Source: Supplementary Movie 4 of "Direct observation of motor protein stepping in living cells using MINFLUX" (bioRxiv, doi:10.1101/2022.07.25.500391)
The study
The authors develop tracking of single fluorophores by MINFLUX, in which a donut-shaped laser beam is repeatedly re-centred on one dye molecule to locate it with nanometre precision, and use it to follow kinesin-1 on microtubules in fixed and living cells.

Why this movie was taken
It belongs to the motor-PAINT experiments. Human U2OS cells are permeabilised and gently fixed to preserve microtubules, then purified Drosophila kinesin (DmKHC 1-431, SNAP-tagged at its C-terminal tail end and labelled with the dye JF646) is added. ATP is kept low to slow the motor. The movie replays one track from 2D localizations; no cell image or microtubule is shown. In the matching still-figure style, gray is raw data and black a 20 ms running mean; the red dot is not explained but presumably marks the current position. A clock in ms is printed near the track start, partly hidden by the lines. Scale bar 10 nm.

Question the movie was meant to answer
What path does the label on a single kinesin follow, along and across its direction of travel, as it moves at low ATP?

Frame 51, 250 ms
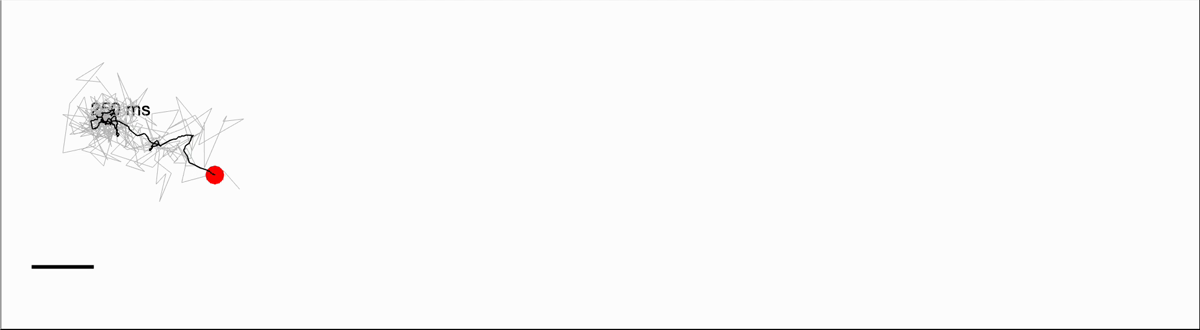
A single kinesin-1 dimer is walking slowly along a microtubule, and its path is being read from one dye at the tail end of its truncated stalk. Kinesin-1 has two motor heads joined by a coiled coil. In other work, ATP binding to the leading head docks its neck linker and swings the rear head forward 16 nm to the next free tubulin site, while the stalk advances about 8 nm, one tubulin dimer, usually toward the plus end. Low ATP lengthens the wait before each step, so dwells should become resolvable. The microtubule comes from a permeabilised, gently fixed U2OS cell and is not drawn, so its axis and polarity must be inferred from the track.

The motor holds its first site for about 165 ms, the label circling within a patch about 4 nm wide. It then moves off: the label pauses briefly near 180-215 ms roughly 8 nm on, gains another 6 nm or so by 230 ms, and is still moving at 250 ms, about 20 nm from the origin. That fits one long wait for ATP followed by at least two quick steps. The overall rate of roughly 80 nm/s is about a tenth of typical speed at saturating ATP. The label also shifts several nanometres sideways, which could be stalk swing, a protofilament change, or simply an oblique track. The wider raw scatter probably mixes localization error with stalk motion.

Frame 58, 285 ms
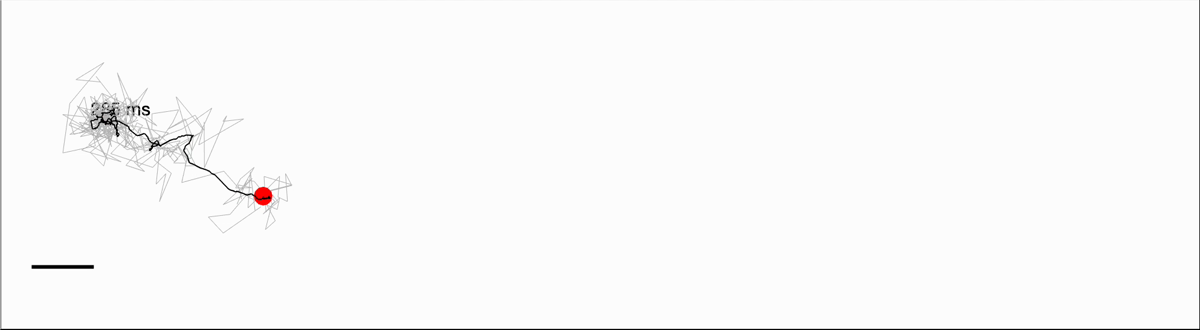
The motor has advanced again and now appears to be waiting at a new site. The label moves about 8 nm onward, most of it by 260 ms, settles by about 270 ms, and then holds to within roughly 1 nm through 285 ms while the averaged path begins to knot and the raw localizations cluster around it. That net shift matches one tubulin dimer, but the position at 250 ms was probably a point in transit rather than a binding site, because the path runs straight through it. Measured from the last bend, the run is nearer 15 nm, so two closely spaced steps are possible. The 20 ms averaging would blur a much faster step into this glide.

The motor is probably held by one head while it waits for ATP: in other work kinesin-1 takes up ATP while only one head is bound, and that state lasts longer when the motor walks more slowly [PMC11136979]. A tail dye cannot show this directly. The advance follows nearly the same slant as the whole track, which favours an oblique microtubule over repeated sidestepping, although a protofilament change remains possible.

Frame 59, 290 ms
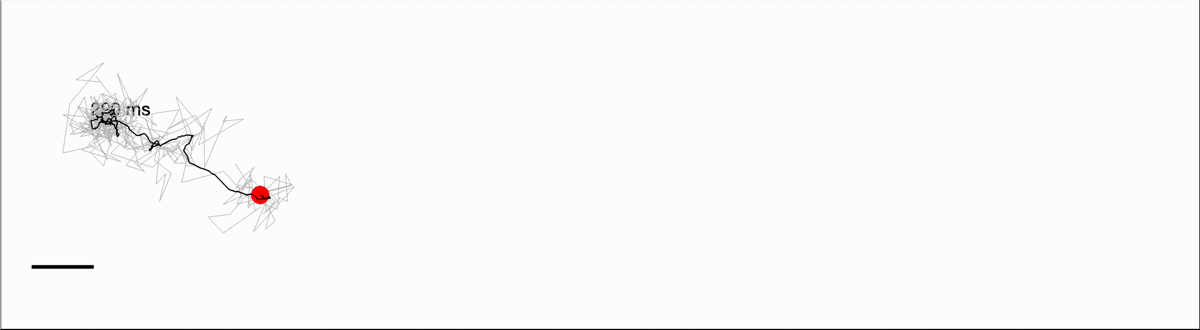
The motor has not stepped: the kinesin still holds the site it reached by about 270 ms, so this dwell has now lasted roughly 20 ms. The averaged label position slips back only about 0.5 nm, folding over itself in a knot about 2 nm long. That is far below the 8 nm expected for a backward step of one tubulin dimer, and with a 20 ms average most of the data behind it is shared with the position at 285 ms.

The few new raw localizations scatter several nanometres to different sides of the knot, as expected if the heads stay anchored while the stalk and its dye wobble, with localization error added. The continued hold strengthens the reading of a true binding site here. The motor is probably waiting for ATP, though this label cannot show nucleotide state or whether one head or both are bound.

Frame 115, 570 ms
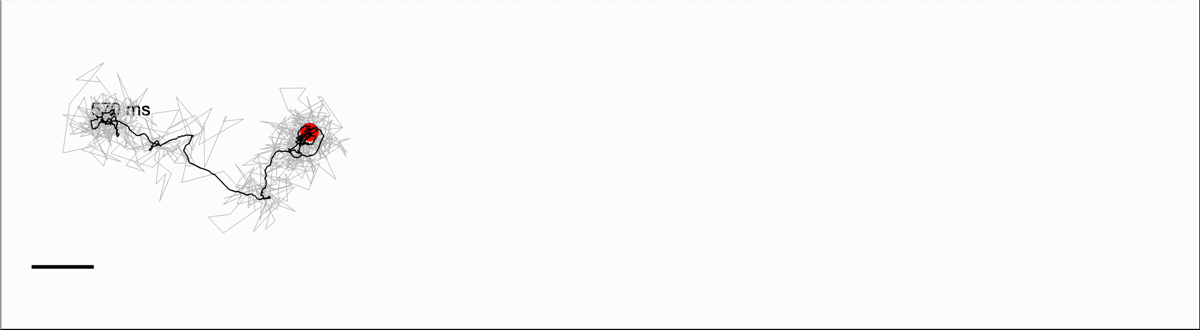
The kinesin steps once more, then enters its longest dwell since 250 ms. Between 290 and 335 ms the label moves about 9 nm, turning sharply from its earlier slant. It then wanders in loops about 4-6 nm across until 570 ms without net progress, so the motor has probably kept one site for roughly 235 ms, fitting slow ATP arrival. The loops probably combine stalk motion with residual localization error. Since they stay below 8 nm, they give no clear evidence of back-steps, though brief ones could be averaged away.

The turn weakens my earlier preference for an oblique microtubule. The label has now undone most of its sideways drift, lying about 32 nm from its start, nearly level with it. If that line approximates the microtubule axis, the latest shift is about 8 nm forward and 9 nm sideways. That suggests one forward step with protofilament switching or stalk swing, which a single tail dye cannot separate.

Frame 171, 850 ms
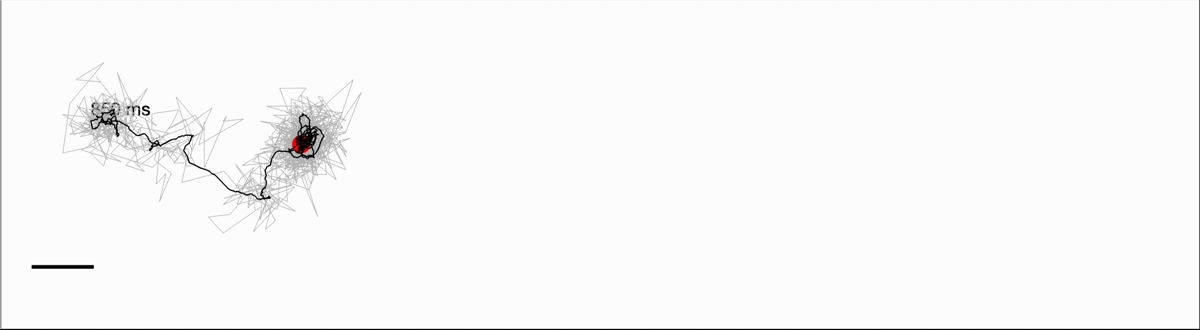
The kinesin stays parked: from 570 to 850 ms the label makes no lasting advance, so this dwell now exceeds 500 ms. Waiting for ATP remains the likeliest cause, since random binding at low ATP should occasionally produce long waits, but a temporary stall, for example at an obstacle on the fixed microtubule, would look the same.

Around 700 ms the label swings roughly 5 nm across the inferred axis and is back within about 25 ms. Because the excursion reverses and adds no forward progress, it is not a completed step. The tethered stalk may have leaned to one side, or a head may have briefly let go and rebound; a sideways visit to a neighbouring protofilament is possible but unproven. Thermal stalk wobble should largely average out over 20 ms, so slower reorientation or residual localization error probably shapes the loops.

Judged from the centre of this longer dwell, the previous shift was nearer 6 nm forward than 8 nm, making its assignment as a simple single step less secure.

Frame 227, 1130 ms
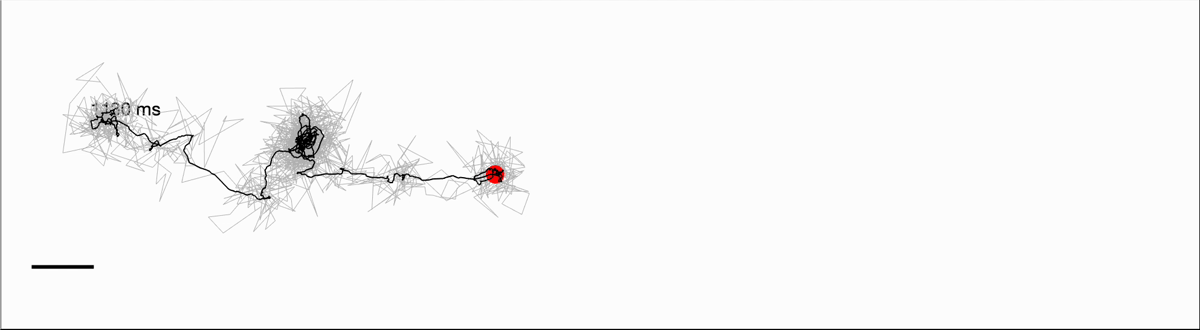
The kinesin leaves its long pause and walks again, advancing about 31 nm, close to four tubulin dimers. By 890 ms the label has shifted about 5 nm sideways with almost no forward gain, and only then moves forward. It runs nearly straight, with a brief dwell about 7 nm on, a clearer one about 9 nm further near 945-990 ms, and a 16 nm advance by 1020 ms. A tail label should gain only 8 nm per step, so the last advance probably hides two quick steps blurred by averaging.

This straight run supports the axis inferred earlier. The sideways shift could be stalk reorientation or a protofilament change. It is much smaller than the 25-30 nm sideways jump, also following a stall, in another track from the same study. A long pause ended by a sideways shift would suit an obstacle, but in other work single kinesin-1 motors rarely get round obstacles [PMC6783262], and random ATP waiting explains the pause just as well.

The motor has since held its new site for roughly 110 ms. Its label slipped back about 3-4 nm near 1070 ms and recovered, too small for a full back-step.

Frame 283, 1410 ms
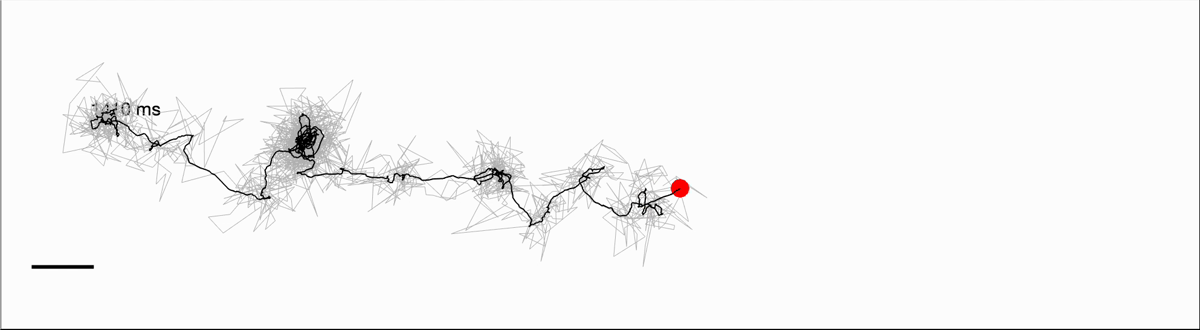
The kinesin keeps walking without another long pause, advancing about 30 nm, or three to four tubulin dimers, at roughly 105 nm/s. Unlike the straight run before it, the tail label now zigzags step by step. It leaves the last site by 1175 ms and swings to the other side of its path, dwelling there until about 1225 ms roughly 8 nm forward and 5-6 nm sideways. It crosses back for a second dwell about 7 nm on, until 1300 ms, retreating 3-4 nm within it, then crosses again to a third dwell about 9 nm further, until 1400 ms. Each advance is close to one dimer and each changes side.

This every-other-step rhythm points to the two heads taking turns. The tail dye probably sits unevenly relative to the head pair, so each exchange of the leading head swings it to the opposite side; the study's authors favour such a label asymmetry for zigzag tracks. Switching protofilaments at every step is less likely, since in other work kinesin-1 switched only about once in 65 steps [PMC11009101]. The small retreat falls short of a full back-step.

By 1410 ms the label has crossed back once more and moved another 5-6 nm forward, and may still be in transit. Net direction follows the earlier inferred axis. Shorter dwells fit random ATP arrival.

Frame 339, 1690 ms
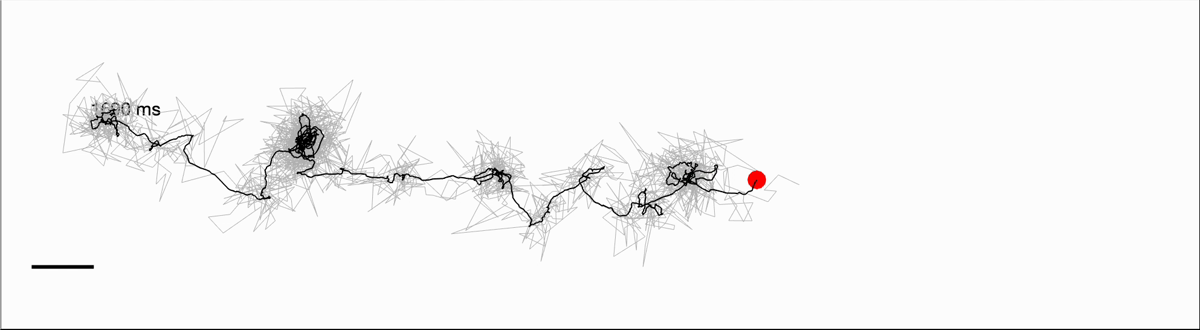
The kinesin completes the step it was taking at 1410 ms, waits for roughly 250 ms, then advances again. The new dwell is centred about 7 nm forward and 5 nm sideways of the last one, on the opposite side of the path, a net shift near 8 nm. The 1410 ms position was therefore in transit, and one tubulin-dimer step that continues the alternating zigzag is the simplest reading. This long wait, following quick steps, fits random ATP arrival at low concentration.

During the wait the tail label loops back 3-4 nm by 1505 ms and recovers, too little for a full back-step, so stalk movement is likelier. Around 1640 ms it reaches about 4-5 nm ahead, then returns. That could be a failed step: in other work each head moves in two substeps of about 8 nm with a one-head-bound state between them [PMC11136979], which should shift the stalk by about half a step. Stalk lean or residual error could look similar.

By 1690 ms the label has moved about 11 nm beyond the dwell centre. With no knot yet, it may be mid-advance, leaving one step plus stalk swing or a second step both possible.

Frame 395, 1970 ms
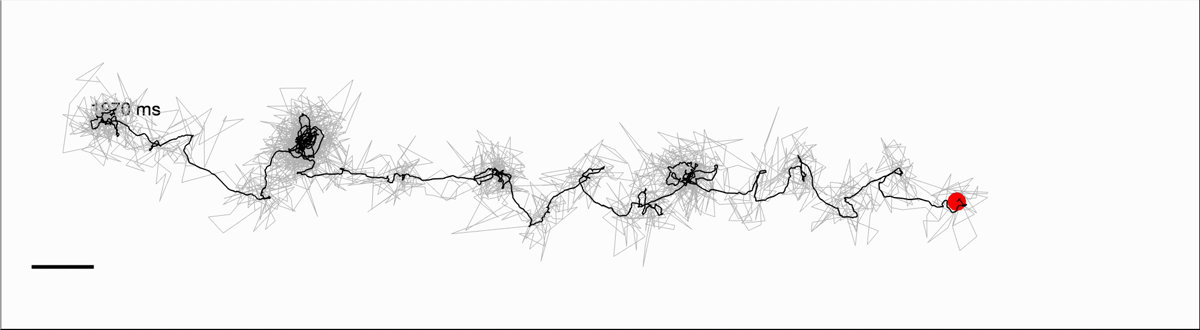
The kinesin keeps walking through a run of short dwells, carrying its tail label about 32 nm along the inferred axis, close to four tubulin dimers, at roughly 115 nm/s. The 1690 ms position was nearly at a site rather than mid-advance: the label goes only 1-2 nm further, then swings back sideways. It next settles about 7 nm ahead until about 1795 ms, dwells about 8 nm further until roughly 1865 ms, and gains another 7 nm by about 1880 ms. There it retreats about 3 nm, too little for a full back-step, then runs about 10 nm to a new knot that it holds from about 1935 ms to 1970 ms.

Forward gains near 8 nm suggest single steps, with short waits for ATP. The centres of these four dwells again lie on alternating sides of the path, 3.5-5 nm apart, with larger momentary swings during the crossings. The side changes at every step, as it did before the last long wait, so the label is probably carried from side to side as the heads take turns leading. Protofilament switching at every step would also give a zigzag but is less likely.

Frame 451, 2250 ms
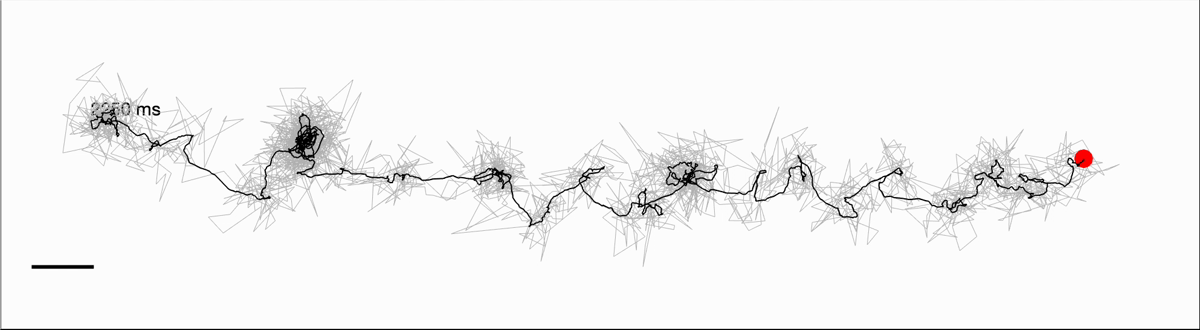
The kinesin keeps walking with short dwells, its tail label gaining about 20 nm along the axis in 280 ms, roughly 73 nm/s. Three positions fit successive tubulin-dimer steps. The label leaves the 1970 ms knot by about 2015 ms and loops near a site 6-7 nm forward and 5 nm sideways from roughly 2065 ms. It then recrosses and centres about 6-7 nm further on, before reaching a position some 7-8 nm beyond that by 2250 ms, which may still be transit.

Between 2155 and 2205 ms the label retraces about 4 nm and returns. That is half a tubulin-dimer step, so stalk lean or a one-head-bound motor is likelier than a full back-step, though averaging could shrink a brief one.

The label has now gone about 157 nm, near 20 dimers, yet stands only about 7 nm sideways from its start. The zigzag still changes side with each step but is weaker here, the last two crossings being only 1-3 nm. Such a bounded alternation favours the dye swinging as the heads exchange over steady spiralling around the microtubule, and repeated protofilament switching is the less likely alternative.

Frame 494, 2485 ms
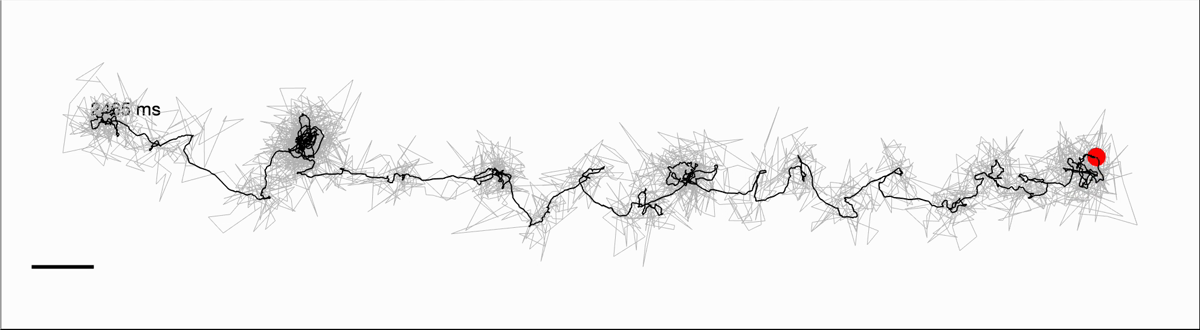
The kinesin stops stepping and waits at one site throughout this interval, so the 2250 ms position was already part of this dwell rather than transit. The label arrived by about 2210 ms and now circles until the clock's last reading, 2465 ms, making a wait of roughly 255 ms within a patch about 6 nm long and 5 nm wide. Its centre lies about 8 nm beyond the preceding short dwell, consistent with one tubulin-dimer step. After a run of quicker steps, another long wait fits random ATP arrival at low concentration, and an obstacle is not needed to explain it.

Within the dwell, the label first swings 4-5 nm sideways by 2300 ms, slips back about 4 nm and recovers by 2365 ms, then keeps crossing the same patch. These reversals fall short of a full back-step, so the stalk is probably leaning while at least one head stays bound, with localization error added.

In the last 15 ms the label swings back sideways, ending only about 2 nm ahead of its 2250 ms position. This is probably more stalk motion; no new step is evident.

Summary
Kinesin-1 carries itself along a microtubule by alternating its two heads. In other work, each ATP drives one head 16 nm forward and the stalk about 8 nm, one tubulin dimer. Here a dye at the end of the truncated stalk follows one motor waiting, mostly for scarce ATP. It holds its first site for about 165 ms and has gone about 20 nm by 250 ms. It advances and turns, then from about 335 to 870 ms stays at one site. By 890 ms the label has shifted sideways, and by 1020 ms it has run nearly straight for about 31 nm. From about 1175 to 2210 ms it progresses in a step-by-step zigzag, interrupted by a wait of roughly 250 ms after 1410 ms, and it holds a last site until the track ends at 2465 ms. The label ends about 160 nm from its start, near 20 dimers, averaging roughly 65 nm/s. Neither lasting reversal nor clear detachment is seen.

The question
The movie answers this largely. Along its travel, the label moves persistently one way through dwells mostly 6-10 nm apart, consistent with single-dimer steps. Larger advances, such as the 16 nm gain by 1020 ms, probably merge two steps within the 20 ms average. Across its travel, the label stays within about 9 nm either side of a line fitted through the track. After the pause that ends near 1170 ms, dwell after dwell lies on alternating sides, usually 3-6 nm apart. This every-other-step displacement is what the authors describe as zigzag motion, found in more than 30% of their tracks. They attribute it to the dye sitting asymmetrically relative to the two heads. The 1130 ms frame shows the straight run, 1410 and 1970 ms the zigzag and the last frame the whole path. Without a drawn microtubule, axis and polarity are inferred, and one tail dye cannot exclude protofilament switching. However, switching at every step is unlikely, since in other work it occurred about once in 65 steps [PMC11009101].

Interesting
1. The label runs straight from 895 to 1020 ms, then changes side at each detected step. I am confident of the change in path, and fairly confident that the zigzag follows the exchange of heads. Why the straight run lacks it is unknown; two of its steps may be hidden, or the motor may have been seen from another side of the microtubule. Compare head-labelled and tail-labelled motors, or track in 3D, on microtubules of known position.

2. The pause of about 500 ms ends with a sideways shift and quick steps, as if the motor passed an obstacle. My confidence is low: at roughly 0.12 s per step, random waiting alone would give such a pause in about a quarter of 20-step tracks, and the shift is no larger than the later zigzag. Vary ATP, and test whether different motors pause at the same site.

3. The label repeatedly retreats 3-4 nm and recovers, and near 1640 ms reaches about 4-5 nm ahead and returns. These could be one-head-bound states or failed steps, but stalk lean and localization error remain plausible; confidence is low to moderate. Check whether they vary with ATP and persist with immobile AMP-PNP-bound motors, using shorter averaging.

